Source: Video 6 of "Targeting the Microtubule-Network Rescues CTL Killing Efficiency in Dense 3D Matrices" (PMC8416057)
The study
The authors embed primary human cytotoxic T lymphocytes (CTLs, activated CD8+ T cells from healthy donors) in 3D bovine type I collagen gels of 2, 4 or 5 mg/ml, and study their migration and their killing of tumour cells.

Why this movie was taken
It is an example cell from the densest gel, 5 mg/ml, with no drug listed. Histone 2B-GFP labels the nucleus (green); LifeAct-mRuby labels actin (red). Light-sheet microscopy, 20x objective, 37°C, one volume every 30 s for 30 min (60 frames), shown as a single 3D view inside a grid box. The line is a software track of the nucleus, not fluorescence; its rainbow colour gives speed, 0.01 to 0.3 µm/s. Scale bar 10 µm.

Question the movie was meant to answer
What do the position, speed and nuclear shape of a CTL do over time in dense collagen, and is there any relation between them?

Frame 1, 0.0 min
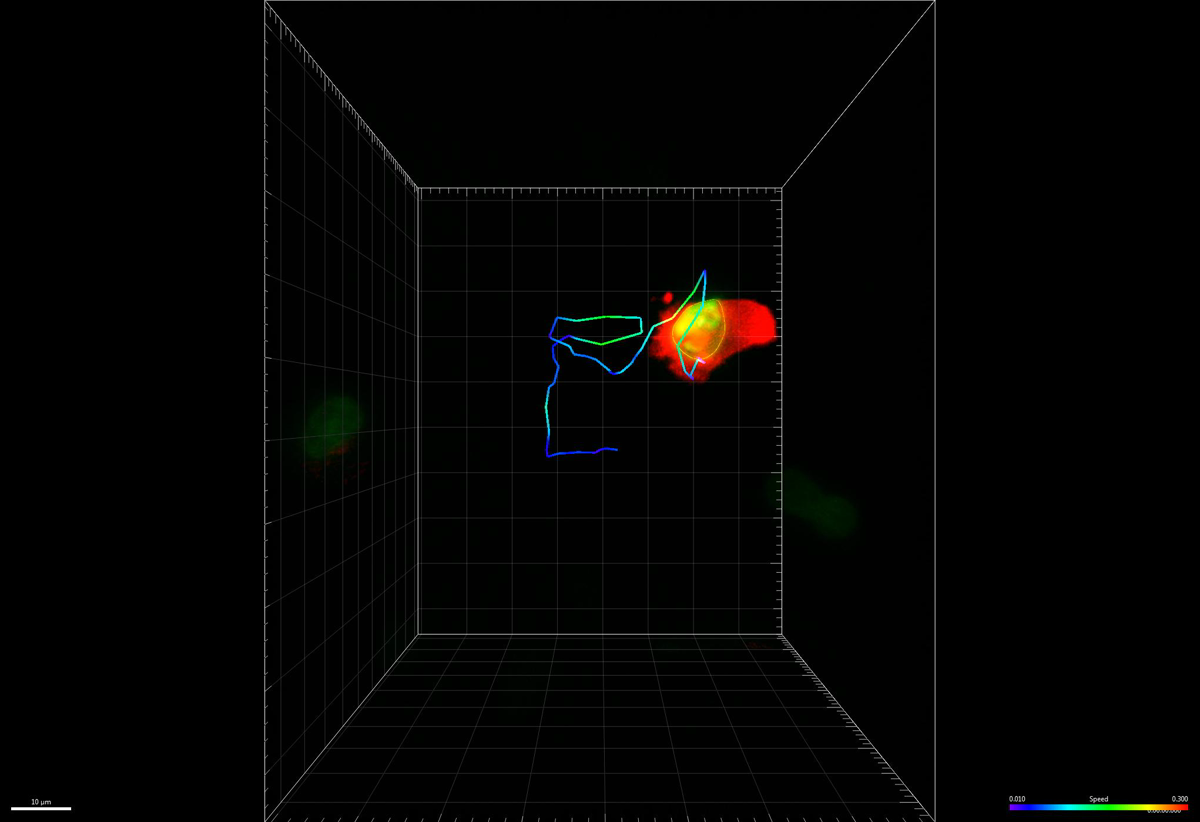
A cytotoxic T lymphocyte sits in a mesh of collagen fibrils, which are unlabelled, so the dark space around it is matrix and fluid. T cells are known to crawl through such gels in an amoeboid way: actin polymerisation pushes protrusions into gaps, actomyosin contraction brings the body along, and adhesion and matrix digestion contribute little. The nucleus is the largest and stiffest part, so where pores are narrower than it is, it must deform or the cell must find another route. Dense collagen should make this limit more frequent, and the movie asks whether nuclear shape and speed change together.

At the start, H2B marks a smooth, rounded-to-oval nucleus roughly 10 µm across, with uneven chromatin and no constriction, so nothing is visibly squeezing it. LifeAct shows a polarised cell, with a broad, actin-rich lobe extending to one side of the nucleus and a ragged margin on the other. One frame cannot say which is the front. A small actin-positive body beside the ragged margin may be a thin protrusion's tip or a shed fragment.

The nuclear track is already drawn in full: it loops and doubles back, with mixed speeds, and probably starts at this nucleus. A dimmer neighbouring nucleus looks elongated and waisted, possibly squeezed in a pore, or two nuclei overlapping.

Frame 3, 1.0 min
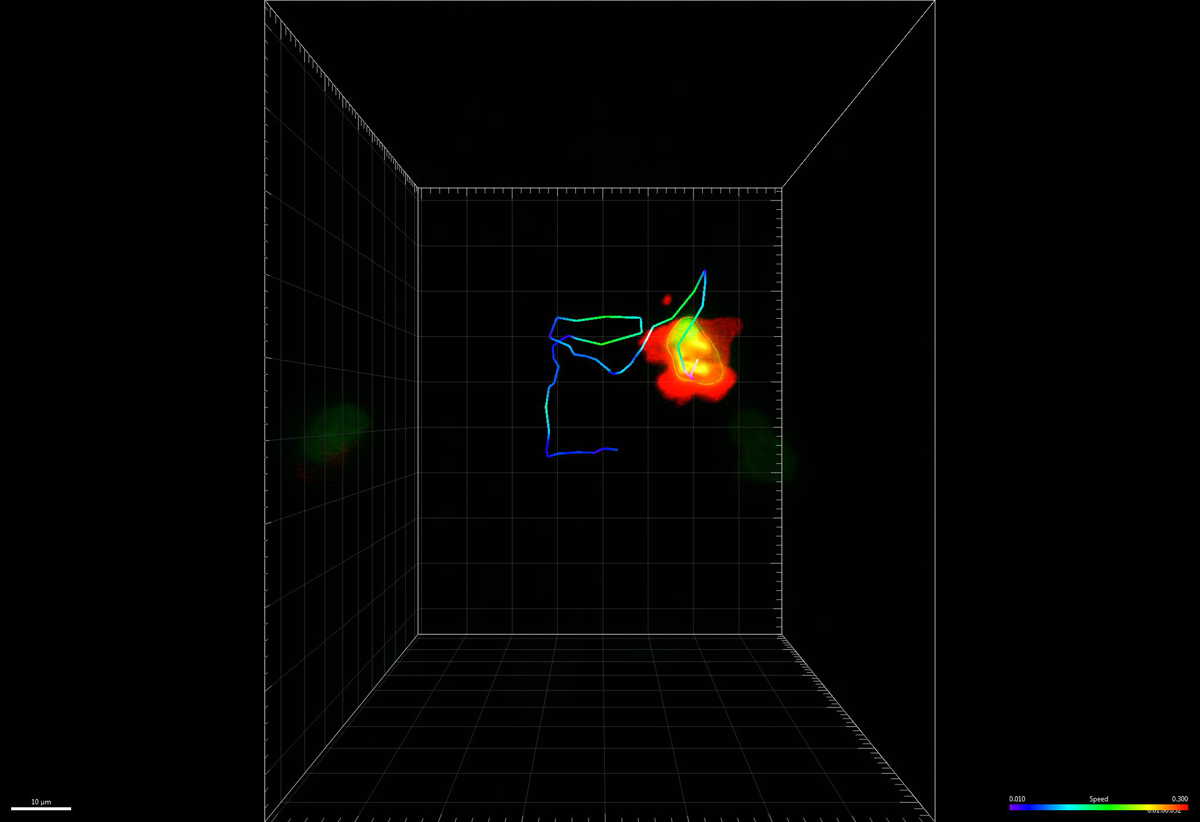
The CTL is changing direction: it withdraws its large actin lobe and builds new ones about a quarter turn away. The old lobe narrows within 30 s and by 1.0 min is a short, dim LifeAct remnant, while a bulge on an adjacent side widens into a broad, scalloped, actin-rich margin. The nucleus follows by roughly 4 µm, so this side now acts as the front. The old lobe was probably an abandoned protrusion, though a contracting rear is possible; actomyosin contraction could empty either this fast.

As it moves, the nucleus changes from rounded to longer and tapered, its broader end toward the new lobes. Moderate squeezing between fibrils or actomyosin pulling could do this, as could rotation of an oval nucleus.

The small actin body stays put as the cell moves off, favouring a shed or stranded fragment. The neighbour's nucleus rounds up, then lengthens again while travelling very roughly 12 µm in the minute, which favours one deformable nucleus over two overlapping and shows that a cell here can move much faster than the CTL does now.

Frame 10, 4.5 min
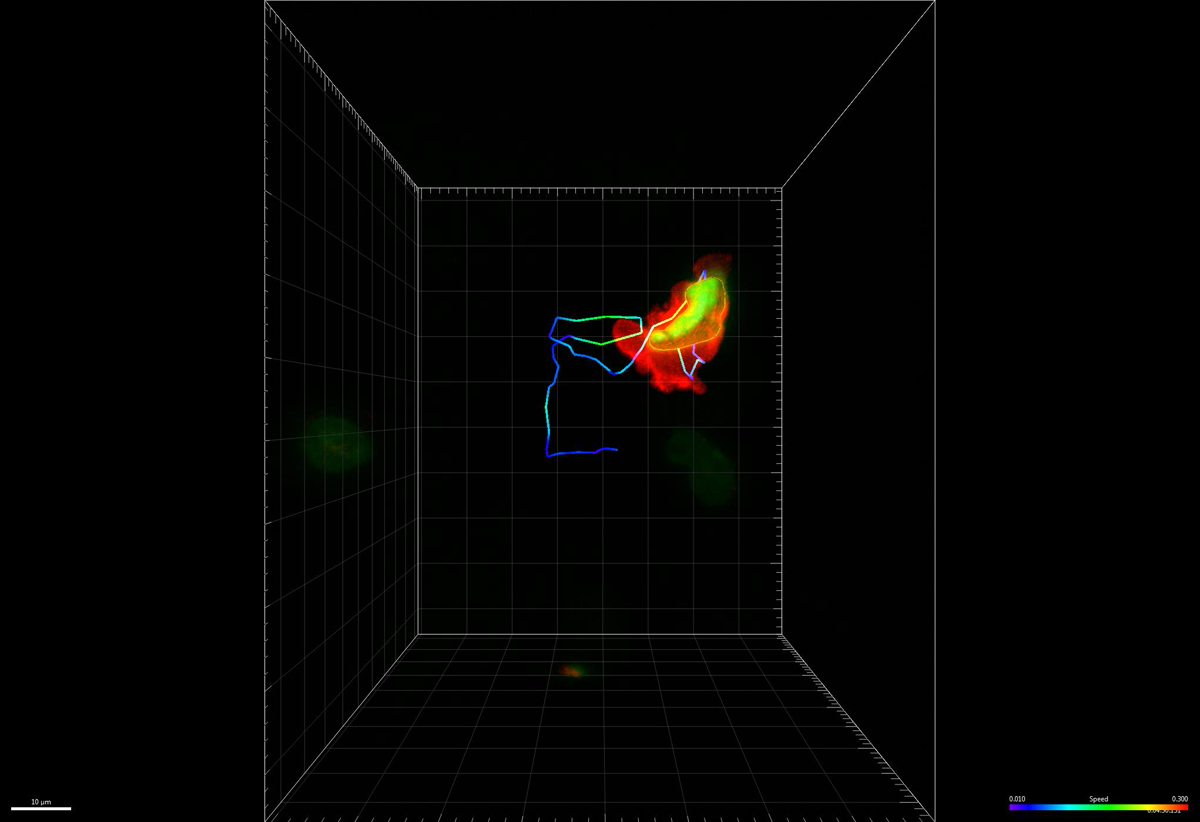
The CTL drops the front it had just built and reverses, so the earlier lobes were another short-lived probe. It retracts to a more compact shape by about 2 min, then LifeAct-rich protrusions grow from the opposite side, toward the small actin body. That body has dimmed steadily since 1.0 min until the new protrusions cover its site; the CTL's own LifeAct stays bright meanwhile, so bleaching alone is unlikely and disassembly or a shift out of the best-lit plane fits better. By 4.0 to 4.5 min a second protrusion extends sideways while actin still trails behind.

The nucleus responds in two phases. It drifts only 1 to 2 µm per 30 s at first while becoming deeply indented into two lobes (2.5 to 3.5 min). It then travels roughly 10 µm in the last minute and stretches into a curved band, with one end toward each protrusion. Here indentation comes with slow movement and elongation with fast movement, in a single episode. A collagen fibre might be notching the nucleus before it slips past, or actomyosin could be pulling it toward two competing fronts; the unlabelled matrix cannot decide.

The neighbour keeps migrating, its nucleus rounding and then becoming waisted again.

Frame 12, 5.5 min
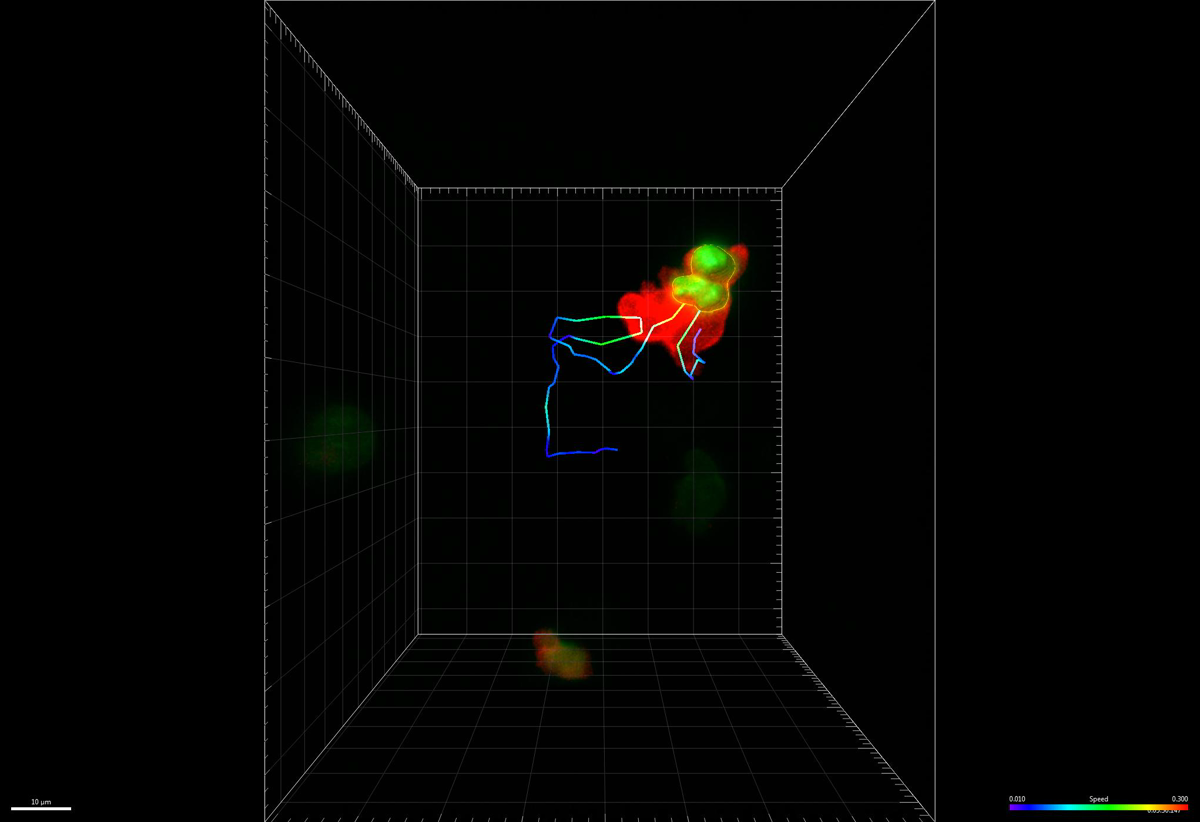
The CTL's nucleus is being pinched again as it advances toward the far protrusion. A notch on one flank of the curved band at 5.0 min becomes a waist between two lobes by 5.5 min, the leading lobe the smaller. A nucleus threading a pore or draped around a collagen fibre would look like this, although a ring of contracting actomyosin could also do it. The lobes remain joined, and the nucleus was similarly indented earlier and recovered, so this is deformation, not division.

The nucleus slows from about 5 to 3 µm per 30 s as the notch appears, then covers about 4 µm as the waist deepens. Slowing therefore goes with the first indentation but not with the tighter pinch.

Most LifeAct lies behind the waist, with only a small actin-rich tip ahead. Rear contraction could be pushing the nucleus forward. Alternatively, the broad side lobe is a competing front.

The neighbour's nucleus loses its waist, becoming oval. Another labelled cell, probably a CTL, enters the imaged volume.

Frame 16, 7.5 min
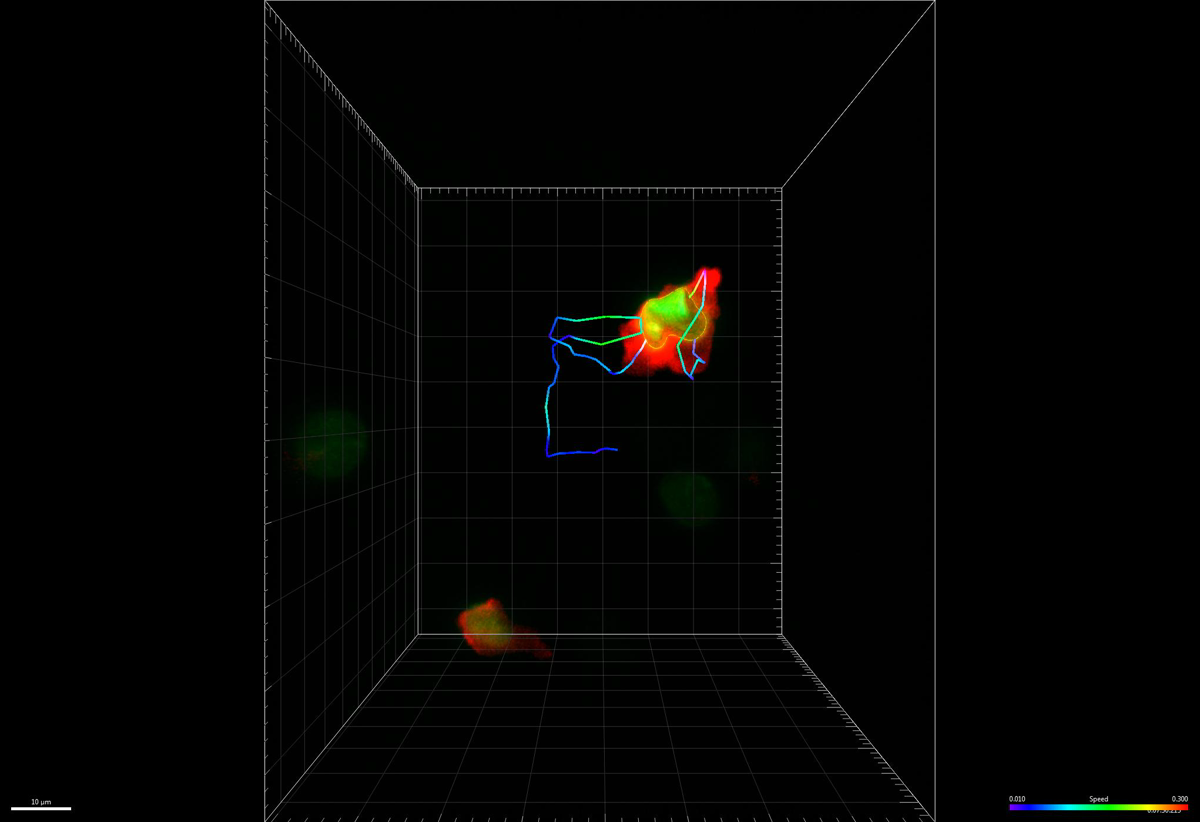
The CTL tries a narrow passage, fails to get its nucleus through and backs out. At 6.0 to 6.5 min the leading nuclear lobe becomes the larger one, so chromatin has moved forward through the waist. By 7.0 min most of it is back behind, and by 7.5 min the nucleus has withdrawn into the cell body as a broad, notched shape. The waist itself stays within about 2 µm, which favours a fixed pore or fibre over pulling between two fronts, though an anchored actomyosin ring remains possible.

The nucleus advances only 1 to 2 µm per 30 s while pinched. It then retreats about 3 µm while still a long dumbbell and 6 µm in the last 30 s, so the constriction holds it going forward but does not keep it from backing out quickly. The LifeAct-rich tip lengthens even as the nucleus backs up, then collapses to a remnant; the cell's leading actin apparently could enter where its nucleus could not. The side lobe has already shrunk by 6.0 min, weakening my suggestion that it was a competing front.

The more recently arrived cell migrates steadily, trailing an actin-positive tail, probably a uropod.

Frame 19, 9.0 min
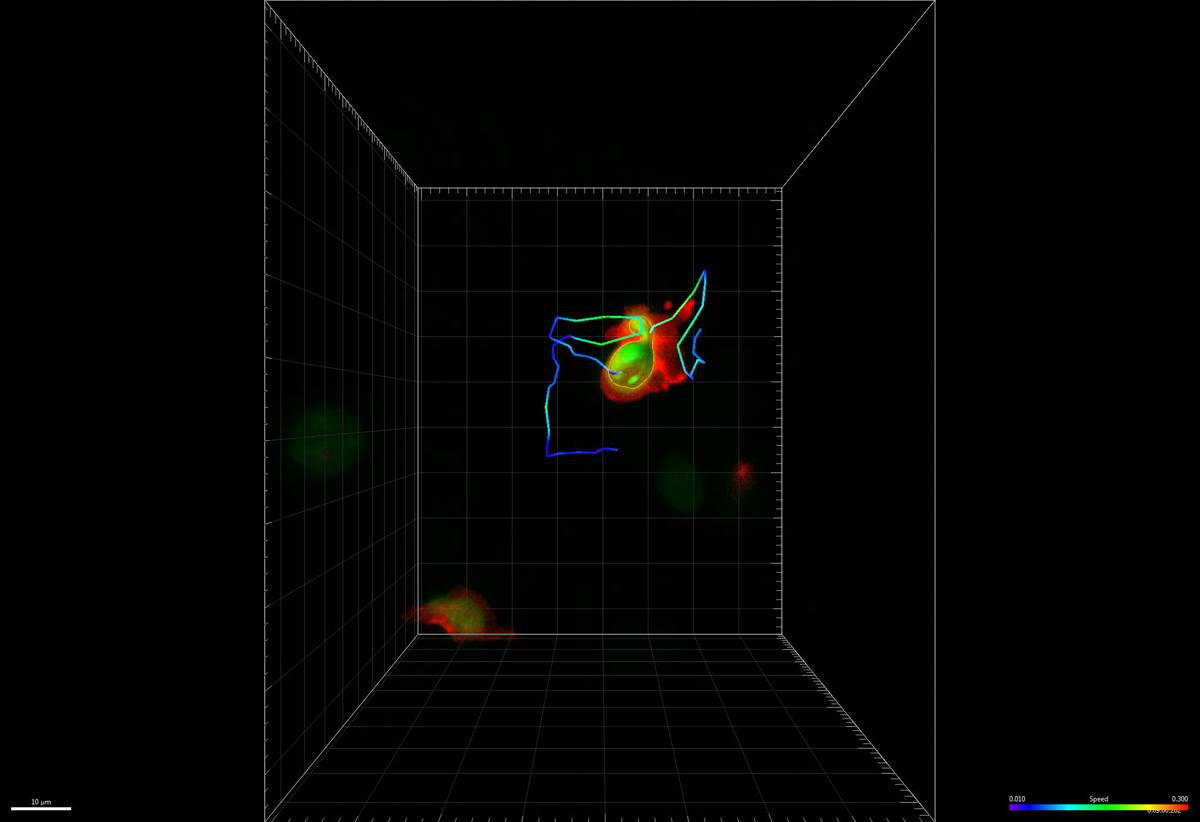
The CTL reverses along a new path, diverging 6 to 10 µm from the one it came by, and its nucleus snags on a new obstacle almost at once. At 8.0 min the nucleus puts out a small side lobe. That lobe then stays within about 1 µm while the bulk of the nucleus swings past it, and by 8.5 min a curved waist joins the two. The nucleus moves roughly 4 µm per 30 s until the waist forms, then about 1 µm by 9.0 min, again linking stalling with constriction. A fixed lobe with a moving bulk suggests a nucleus hooked around a collagen fibre, or entering two gaps at once, though the fibres are unseen.

LifeAct forms only a thin rim around the large leading lobe; most lies behind and beside the nucleus. A smooth, round bulge at the old front appears and vanishes within a minute, probably a pressure-driven bleb. As that margin withdraws it uncovers a small, bright actin body within about 1.5 µm of where the first one faded. It is probably the same structure, so it had not been bleached away.

The cell with the uropod slows to about a third of its earlier pace while redirecting its protrusions, so its fast phase was brief.

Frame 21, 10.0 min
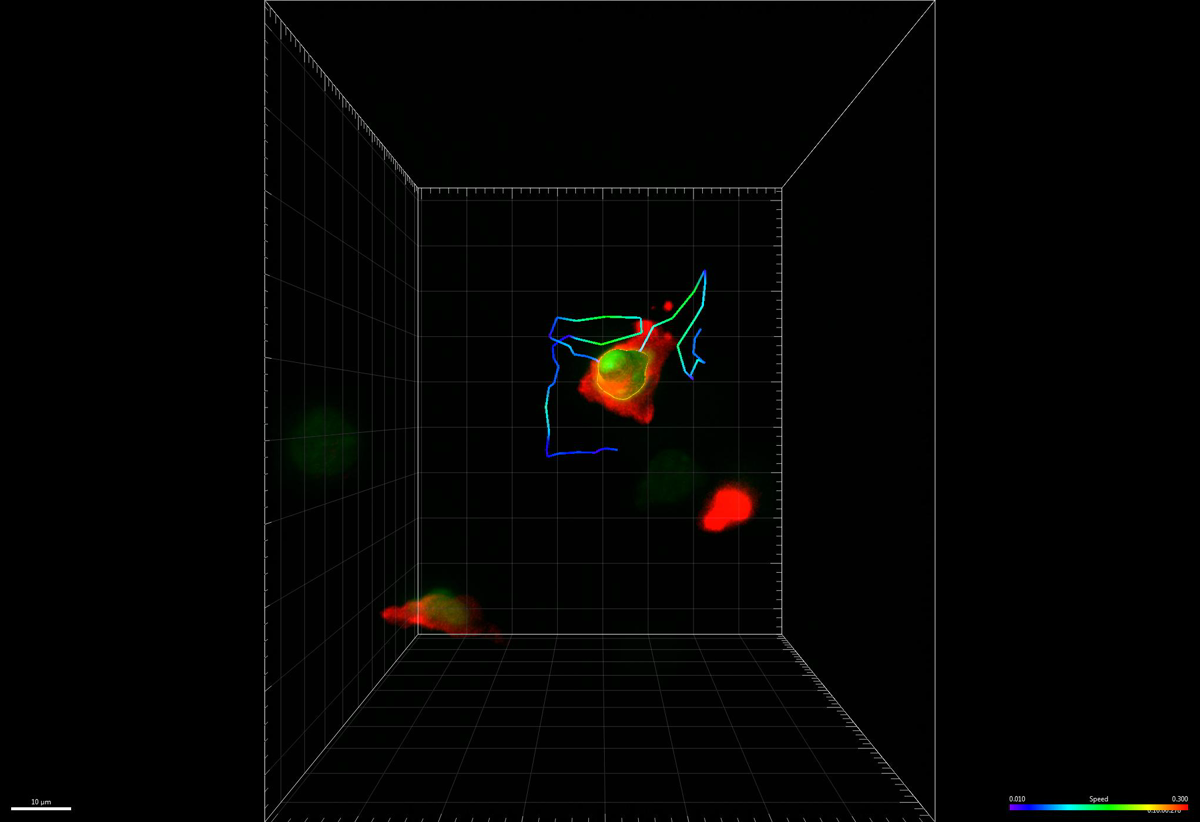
The CTL frees its snagged nucleus by drawing the trapped lobe through the waist into the leading bulk. By 9.5 min the small lobe has nearly emptied into a thin stem, making the nucleus teardrop-shaped; by 10.0 min it is compact and rounded with only a shallow notch. So this time the chromatin passes forward rather than backing out. Contraction behind, pulling from ahead or elastic recoil could all do this.

The bulk advances only about 2 µm, so speed stays low although the constriction is gone. That weakens the simple link between stalling and constriction: the cell may first need to build a new front. LifeAct supports this, spreading beyond the nucleus into two pointed protrusions while a tapering tail narrows at the abandoned site, with the small actin body beyond it.

A strongly LifeAct-positive body nearby, glimpsed on and off since about 6 min, now grows from roughly 25 to 60 µm² in 30 s, still without detectable H2B; it is probably part of another cell moving into the volume. The cell with the uropod keeps creeping at the same slow pace, led by a sharpening protrusion.

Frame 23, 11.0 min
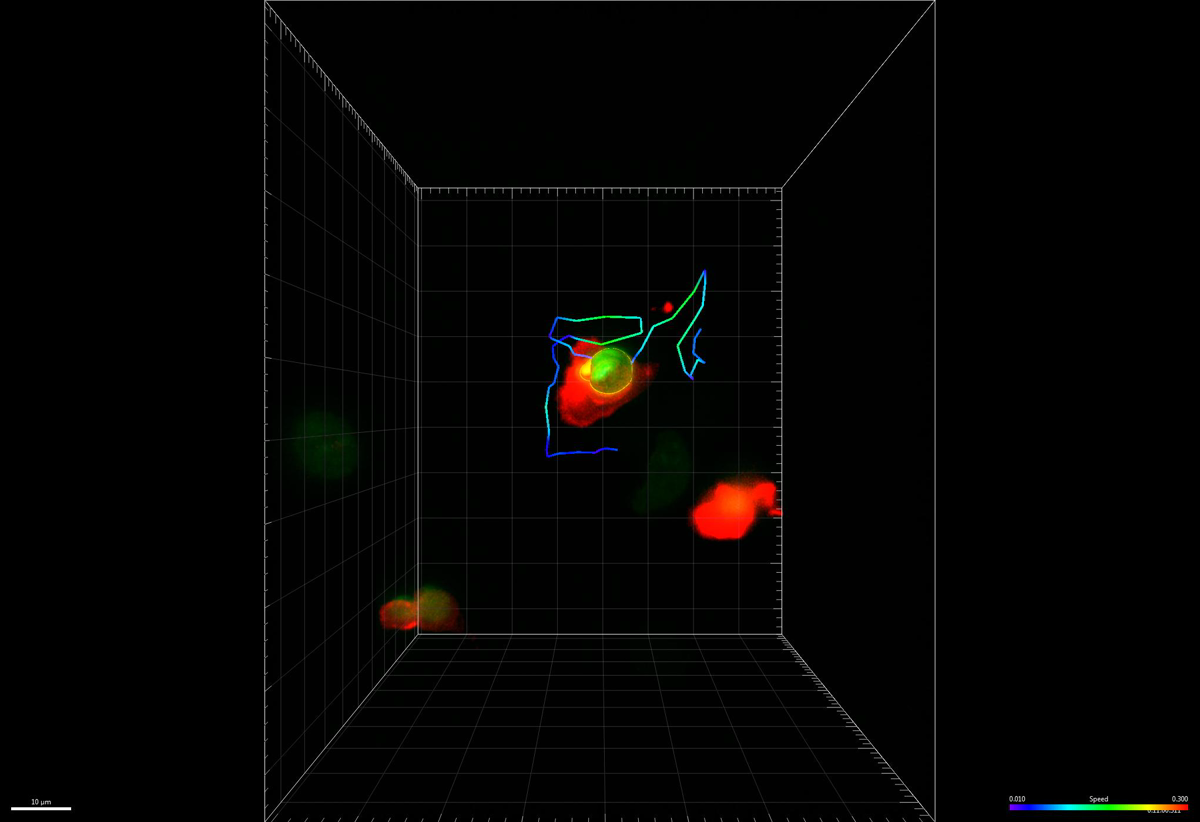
The CTL narrows its competition between fronts, with two pointed protrusions giving way to one broad lobe. By 10.5 min the old tail has largely been drawn in and the protrusion on one flank has widened; by 11.0 min the other is only a small point and LifeAct is concentrated beside the nucleus in the broad lobe. Actomyosin contraction probably clears the losing sites while actin polymerisation sustains the winner.

The nucleus becomes nearly spherical at 10.5 min but advances only about 2.5 µm in the whole minute. This round, slow state further weakens a simple link between constriction and stalling: a relaxed nucleus does not make the cell fast. By 11.0 min a small nuclear bud points toward the new lobe, perhaps the first chromatin entering another gap, although local actomyosin squeezing could also push it out.

The cell with the uropod draws in its tail and swells its sharp protrusion into a rounded lobe, joined to the nuclear region by a waist. The LifeAct-rich body enlarges to over 100 µm² and extends a protrusion, and an H2B glow now shows inside it: this is a cell bringing its nucleus into the volume behind its actin-rich part.

